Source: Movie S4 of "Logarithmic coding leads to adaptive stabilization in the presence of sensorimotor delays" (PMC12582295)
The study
The authors hold two-week-old larvae by the head in agarose, film the tail, convert its movements into a fictive swimming speed V, and move a pattern projected beneath the fish accordingly. They ask how the fish uses optic flow to control its swimming, and record neurons across the brain.

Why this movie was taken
It is an example of brain imaging in closed loop, when swimming changes what the fish sees. Neurons express the nuclear calcium sensor H2B-GCaMP6s (grayscale, brighter when calcium rises). Top: four of the brain sections from a light-sheet microscope, with depth z printed (-30, -59, -89, -119 µm); scale bars 100 µm. Bottom: flow rate (rad/s) against time (s); grey, imposed external current ωext (0.22, 0.33 or 0.5 rad/s in different trials); black, feedback flow αV from the fish's own fictive swimming. Feedback gains: α = 1.5 cm⁻¹ (translation), β = 0.25 (rotation). About 2.3 brain volumes per second; playback 10 times real speed.

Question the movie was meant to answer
What do brain calcium signals and fictive swimming do when external currents of different strengths are presented?

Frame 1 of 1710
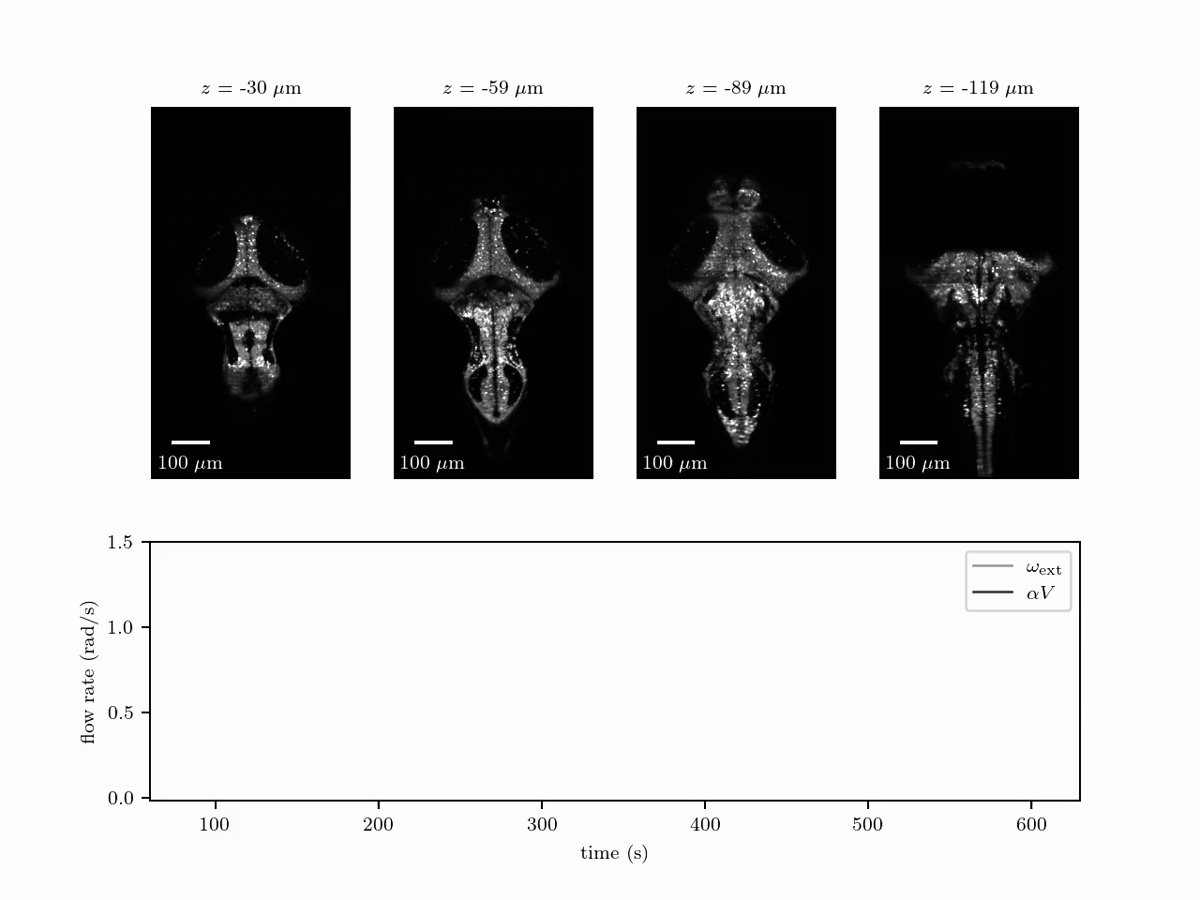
The system is a sensorimotor loop in a larval *Danionella* brain. Whole-field motion beneath a fish normally signals that a current is carrying it away, and the animal swims to cancel that drift (the optomotor response). In larval zebrafish, retinal signals reach direction-selective pretectal neurons, whose output engages midbrain and hindbrain premotor cells that drive spinal circuits; a similar route is likely here. *Danionella* larvae, unlike bout-swimming zebrafish, are known to swim in long continuous episodes, so speed can be adjusted while swimming. Here fictive swimming feeds back as αV, which should oppose ωext, and varying the current tests how activity and swimming scale with the flow the fish must counter.

The H2B sensor marks nuclei, so dense cell-body layers stand out while synaptic neuropil stays dark. The paired dark ovals beside the midbrain midline are probably tectal neuropil bordered by periventricular cells; behind them lie the cerebellar region and hindbrain, narrowing in the deepest section toward the spinal cord.

Neurons across all four sections already show uneven brightness, but a single frame cannot separate calcium from expression level. Neither trace has begun, so the stimulus and swimming state are unknown; this is the reference for later changes, which nuclear GCaMP6s will report with seconds-long smoothing.

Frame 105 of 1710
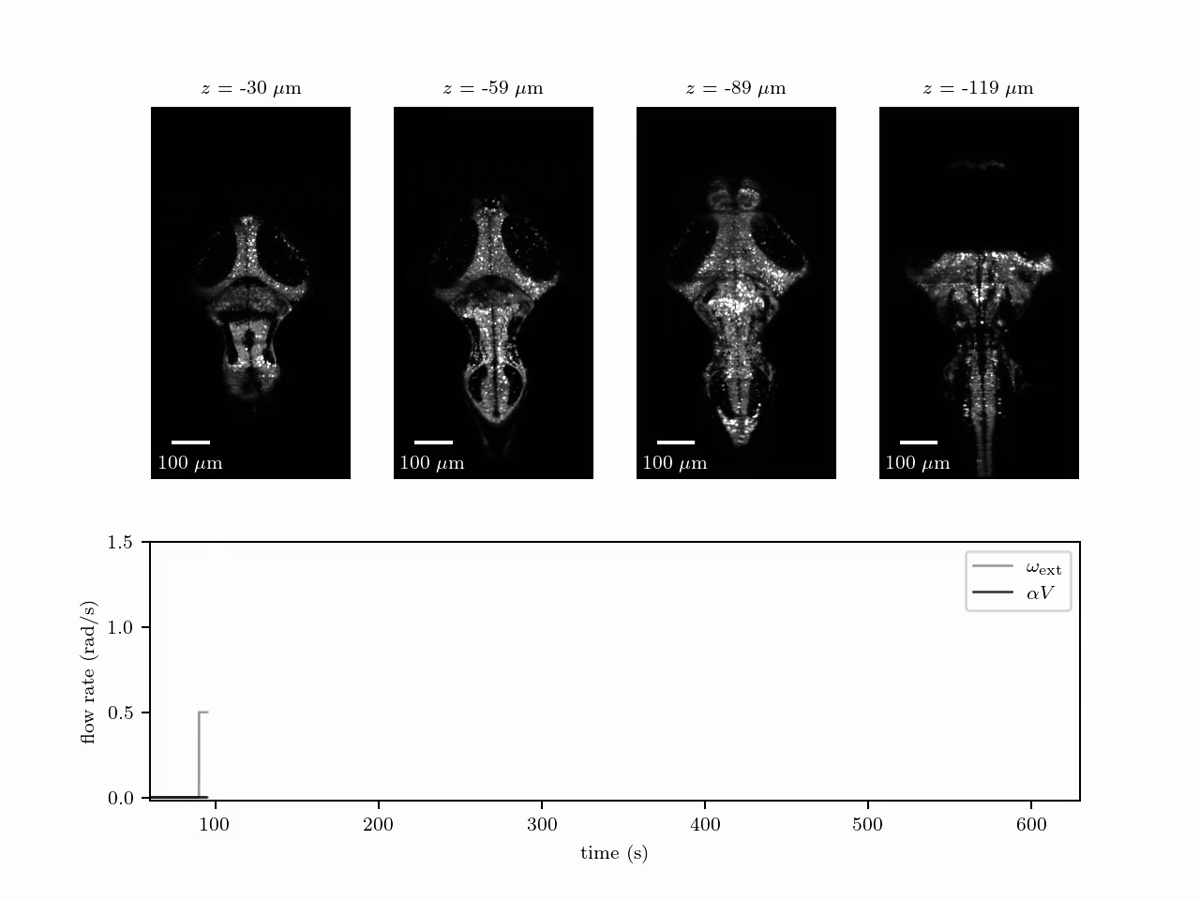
The fish now sees a current but has not begun to swim, so the new activity is probably mainly visual, perhaps with some motor preparation. ωext stepped to 0.5 rad/s at about 90 s, and αV is still zero some 5 s later. Without swimming feedback, the imposed drift goes uncancelled.

Before the step, neurons along the midline of the anterior hindbrain dimmed over the first 10-20 s while the fish stayed still. Part of their initial brightness was therefore calcium, perhaps left over from activity before the trace begins.

After the step, neurons brighten in the posterior midbrain, in a compact midline group at the midbrain-hindbrain border (-89 µm), and along the front of the deepest section. One side of the midbrain brightens more, possibly from unequal visual drive or detection. The caudal hindbrain changes little, consistent with flow reaching midbrain and anterior hindbrain circuits before spinal locomotor output is engaged. The delay could reflect gradual accumulation of motion evidence, as shown in larval zebrafish, or low motor readiness.

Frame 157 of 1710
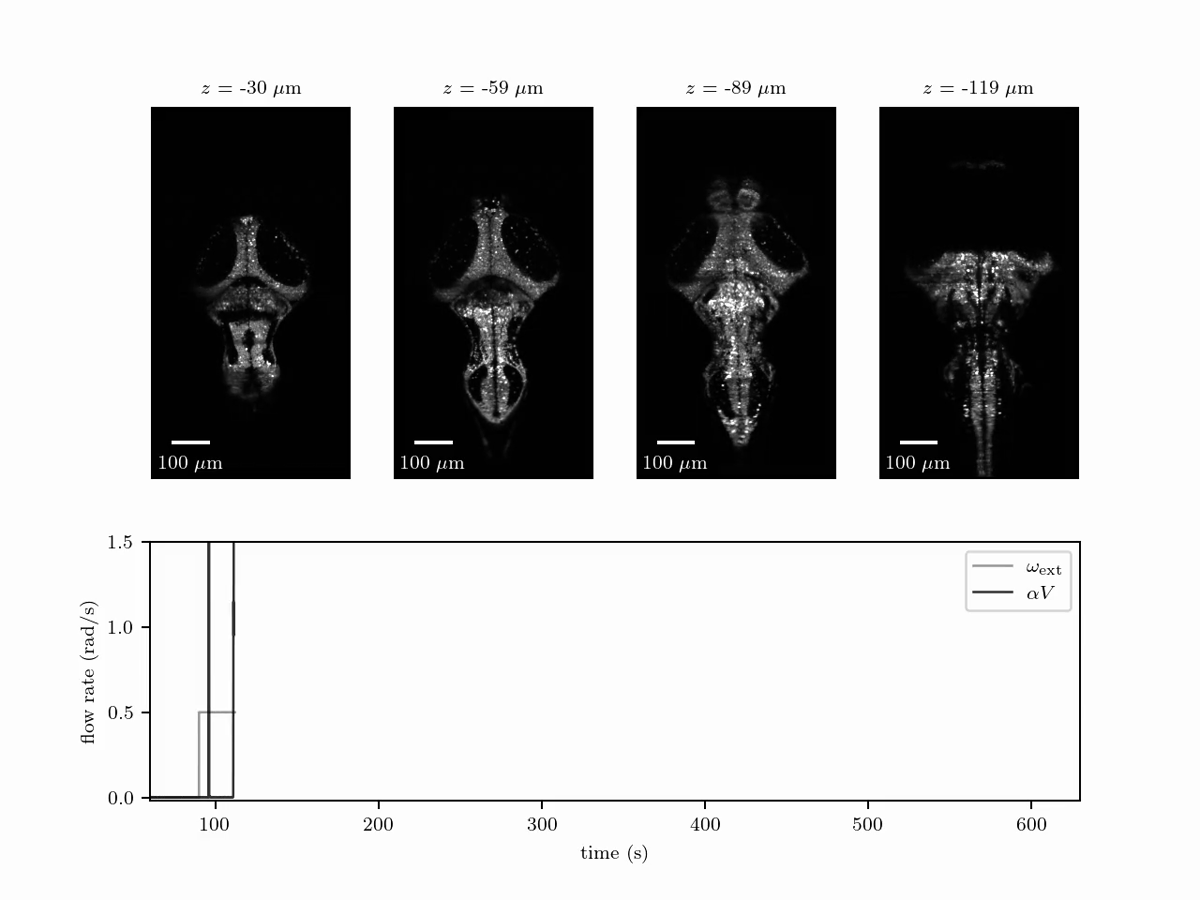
The fish has begun to swim, but only in bursts, so it does not yet hold steady against the current. Its first burst came about 6 s after the 0.5 rad/s onset and lasted roughly a second or less. The feedback flow αV exceeded the 1.5 rad/s plot limit, at least three times the drift, so the visual flow should have briefly reversed. That reversal may have helped stop the swim, though the burst could also have been preset. The fish then stayed still for about 15 s in uncancelled drift before swimming again near 111 s, with αV near 1 rad/s after an off-scale rise.

The first burst recruits a different set of cells from the drift. A symmetric pair of spots in the deep hindbrain (-119 µm) roughly doubles in brightness within about a second and fades over the next 5 s, and caudal hindbrain columns brighten on both sides. This looks like a strong motor command, perhaps through large reticulospinal neurons, or feedback from the movement. Midline neurons at the front of the deepest section had already brightened with the drift, so they probably carry visual signals. During the pause the lateral midbrain loses more than half of its response although the drift continues, which suggests adaptation. The midbrain-hindbrain group fades more slowly; it could carry continuing drift or swim drive, but slow nuclear calcium decay also contributes.

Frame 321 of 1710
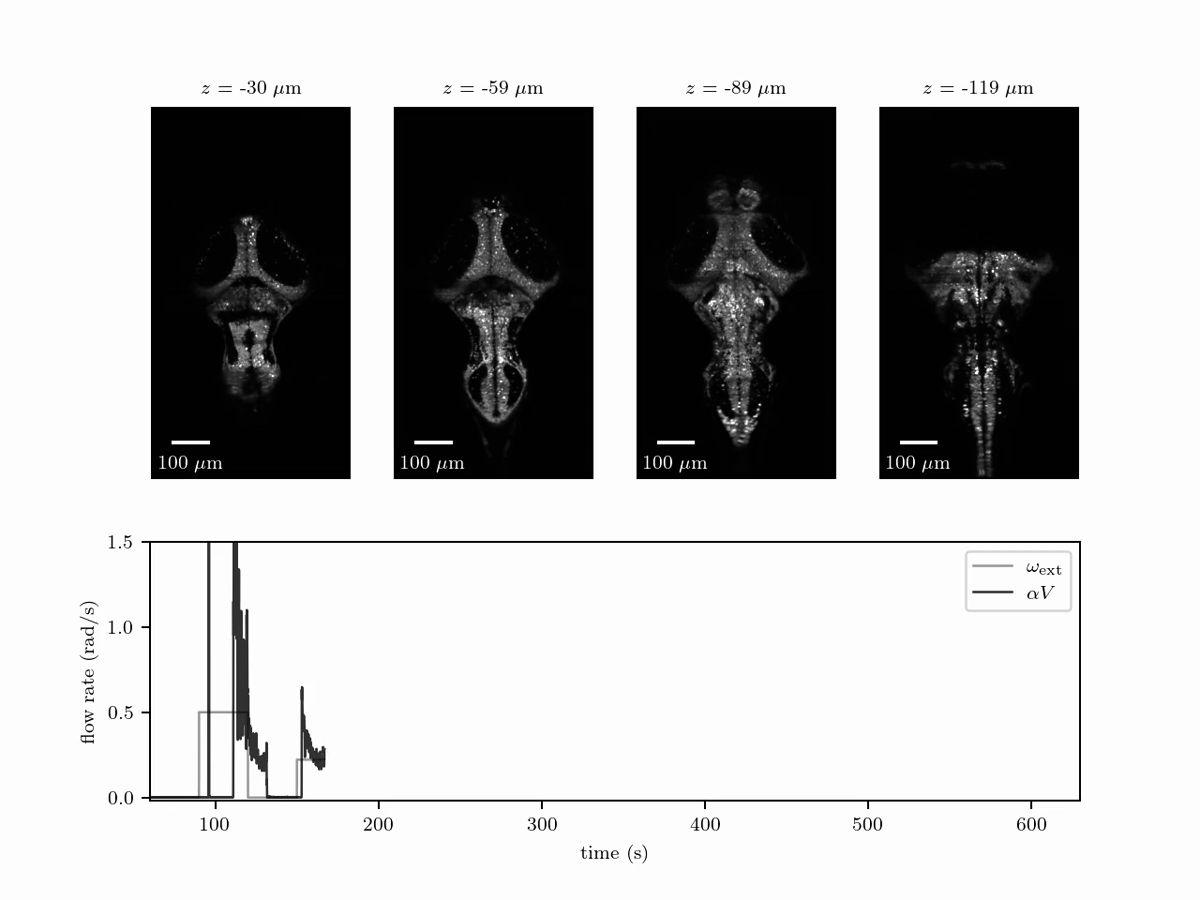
The fish now swims continuously and slowly adjusts its speed toward the value that cancels the drift. The swim begun near 111 s lasted about 20 s. When the 0.5 rad/s current ended at 120 s, the fish swam on for about 11 s, slowing gradually, although its own feedback now drove the net flow backward. This points to persistent motor drive that visual error probably trims over seconds, rather than a reflex to instantaneous flow. Facing 0.22 rad/s from 150 s, the fish started within about 3 s, overshot to roughly 0.65, then settled until αV nearly matched ωext.

The weak current again brightens the lateral midbrain, about half as strongly as the first strong one, and that signal fades once swimming cancels the drift, as expected of neurons reporting residual flow. The midbrain-hindbrain midline group rises and falls in the same way.

Caudal hindbrain neurons in the deepest section are bright during swimming, dim at rest and brighten again with the new swim, suggesting locomotor or premotor activity. Lateral anterior-hindbrain clusters (-59 µm) and neurons in the posterior -30 µm section brighten within a few seconds of the stop at about 131 s and, in the -30 µm cells, fall sharply when swimming resumes. They possibly signal rest or termination, although the -59 µm clusters were also bright early in the swim.

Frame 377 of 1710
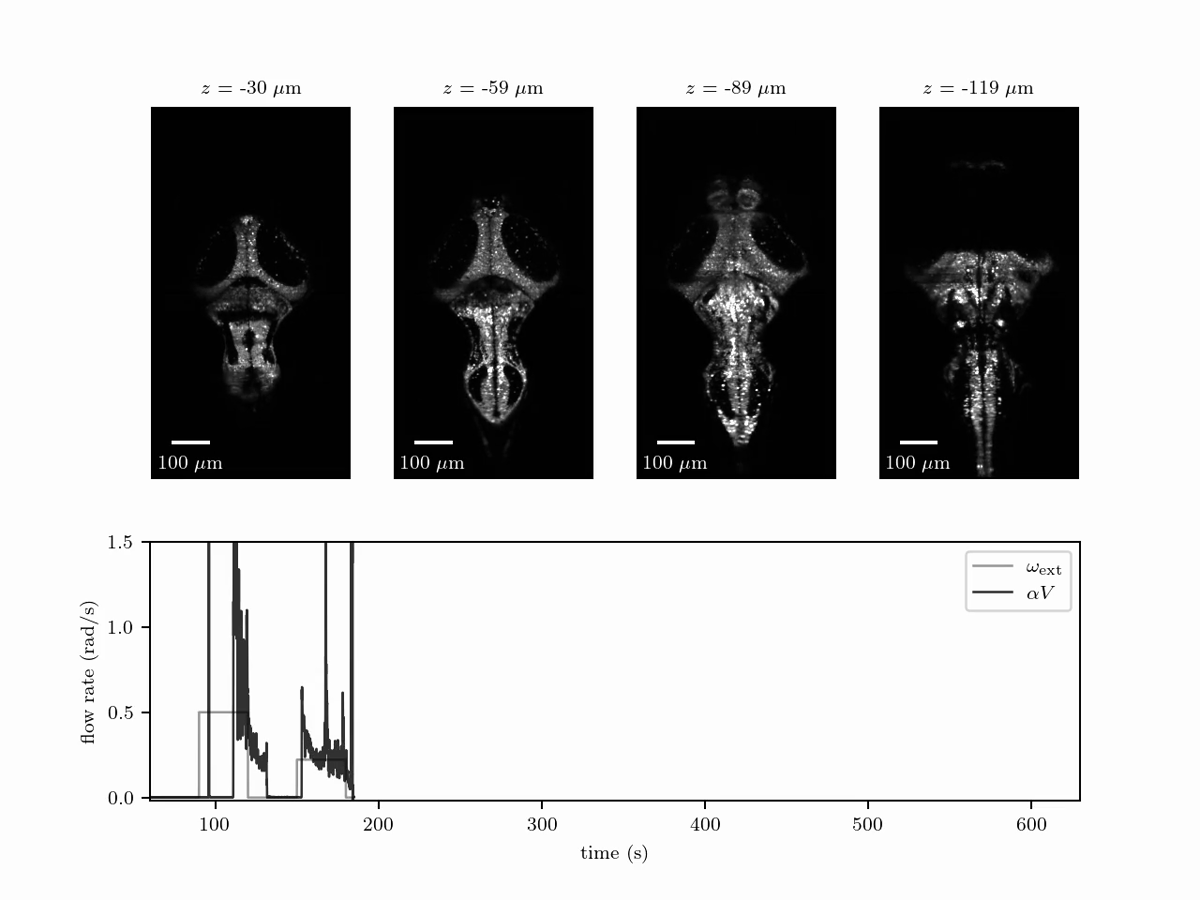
The fish holds its speed against the weak current, then ends the swim with a violent burst that recruits much of the hindbrain. Until 180 s, αV hovers around 0.22 rad/s, and an off-scale burst near 168 s only briefly interrupts it. That quick return suggests the slow speed drive survives the perturbation. When the current stops, swimming slows over about 3 s, then αV goes off scale near 184 s and drops to about zero.

With no imposed drift left to cancel, the second burst is probably struggle- or escape-like, a mode separate from speed regulation. Hindbrain neurons brighten abruptly on both sides in the three deeper sections, and the symmetric pair of spots (-119 µm), possibly large reticulospinal neurons, more than doubles in brightness. The same pair and the same caudal columns responded at 96 s, so that burst probably belonged to this mode rather than to the optomotor swim; at 168 s the pair responded only weakly. The forebrain and tectal regions change much less than the hindbrain, so this is unlikely to be a global brightness change. The signals could combine motor command, movement feedback and the sudden visual reversal.

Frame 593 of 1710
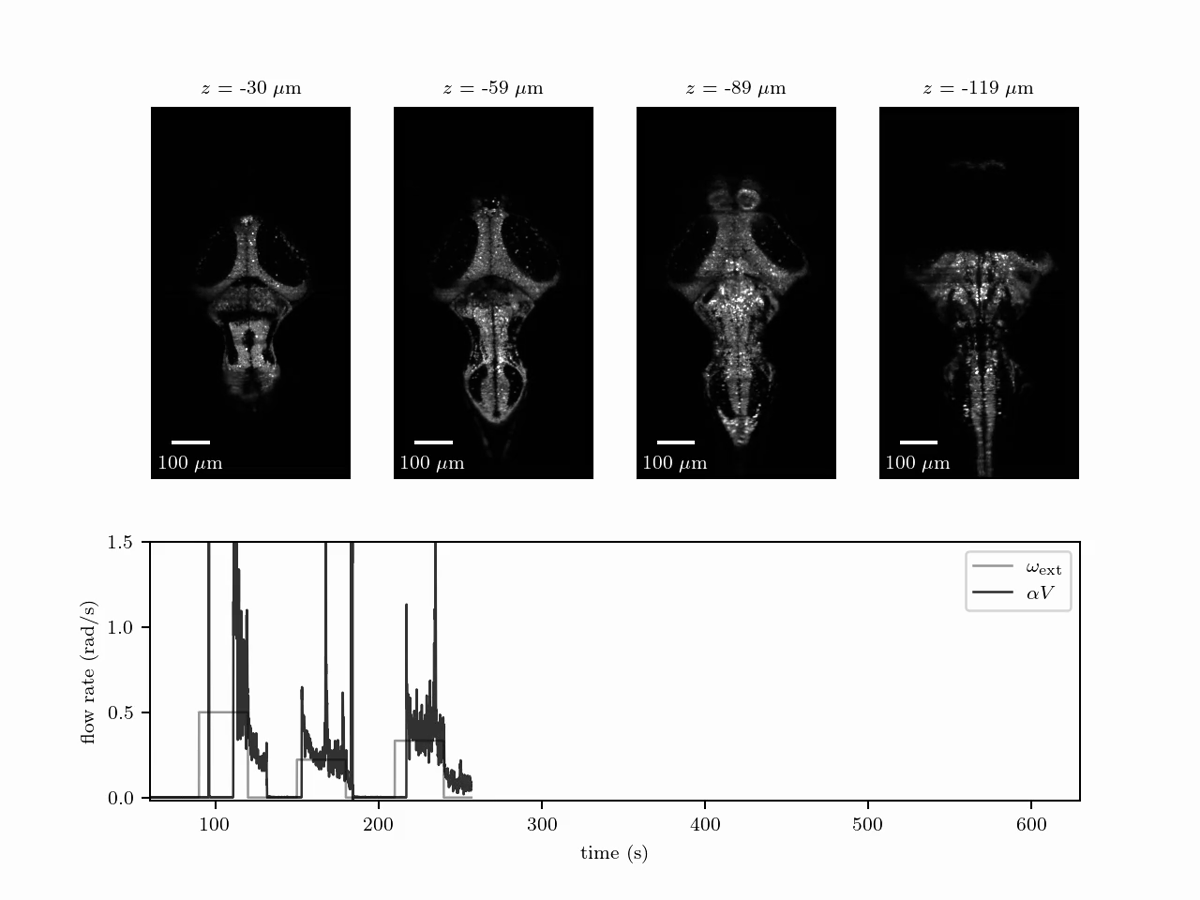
The fish now matches a third current, swimming faster than in the weak trial, and keeps going slowly once the current ends. After resting from about 184 s, it waits about 7 s into the 0.33 rad/s current, overshoots to 1.1, then fluctuates around 0.4, slightly above cancellation. The latency does not shorten with stronger current (about 3 s at 0.22), so internal readiness probably matters alongside motion evidence.

The wait repeats the separation of seeing from swimming: lateral midbrain neurons on both sides, the front of the deepest section and the midbrain-hindbrain midline group (-89 µm) brighten within a few seconds of onset while the caudal hindbrain stays dim. A column beside the anterior hindbrain midline (-59 µm) also brightens on one side before any movement, perhaps a lateralized motor bias. Caudal neurons then brighten with swimming, far less than at 184 s, and the visual signals decline as the drift is cancelled.

An off-scale burst near 235 s leaves swimming intact, supporting a speed drive that outlasts such bursts. When the current stops at 240 s, αV falls within a few seconds to about 0.1 and persists to 257 s despite self-generated backward flow. Visual error probably reduces an ongoing drive without immediately abolishing it. The paired deep spots stay dim in slow swimming and respond weakly to the burst, so they probably report vigorous movement rather than swimming itself.

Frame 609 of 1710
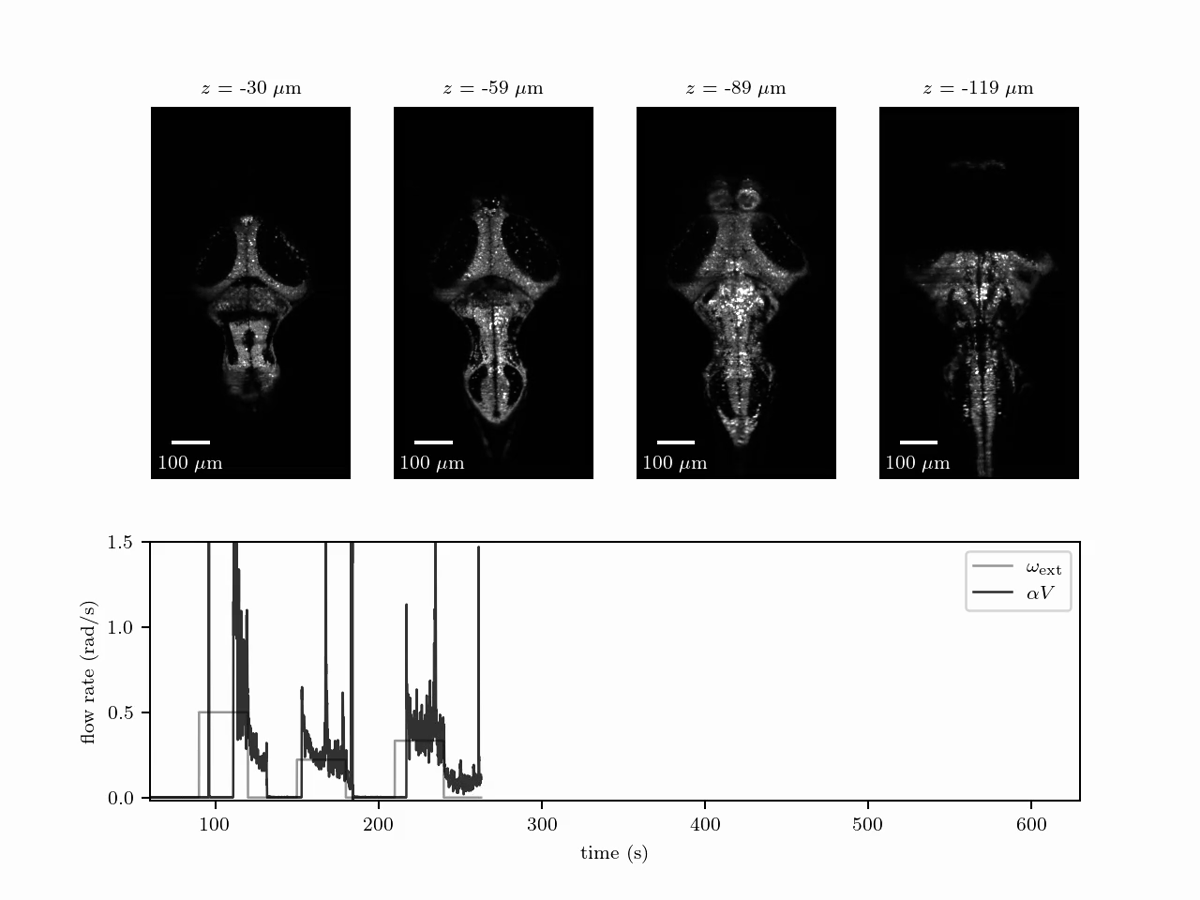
The fish interrupts its slow, current-free swim with one brief, vigorous movement, and hindbrain neurons are active mainly on one side. αV rises from about 0.1 to nearly 1.5 rad/s around 261 s, then returns to 0.1-0.2 by 263 s. With no imposed drift to correct, the burst is probably internally triggered or provoked by the self-generated backward flow, and the slow drive again seems to survive it.

A column along one side of the hindbrain midline (-59 µm) brightens while its counterpart stays dim, and caudal neurons on the same side (-119 µm) brighten with the burst. The column starts to rise about 3 s before the movement, too early to be only its consequence. In larval zebrafish, an anterior hindbrain region whose two sides alternate slowly biases the direction of successive turns (PMC4841782); a similar population here may have set the side of an asymmetric movement. αV alone cannot show direction.

Midline neurons near the midbrain-hindbrain border and in the anterior hindbrain (-89 µm) also brighten. The widespread bilateral flare of 184 s is absent, and the paired deep spots do not brighten, so they may need a stronger or different movement than a brief speed rise.

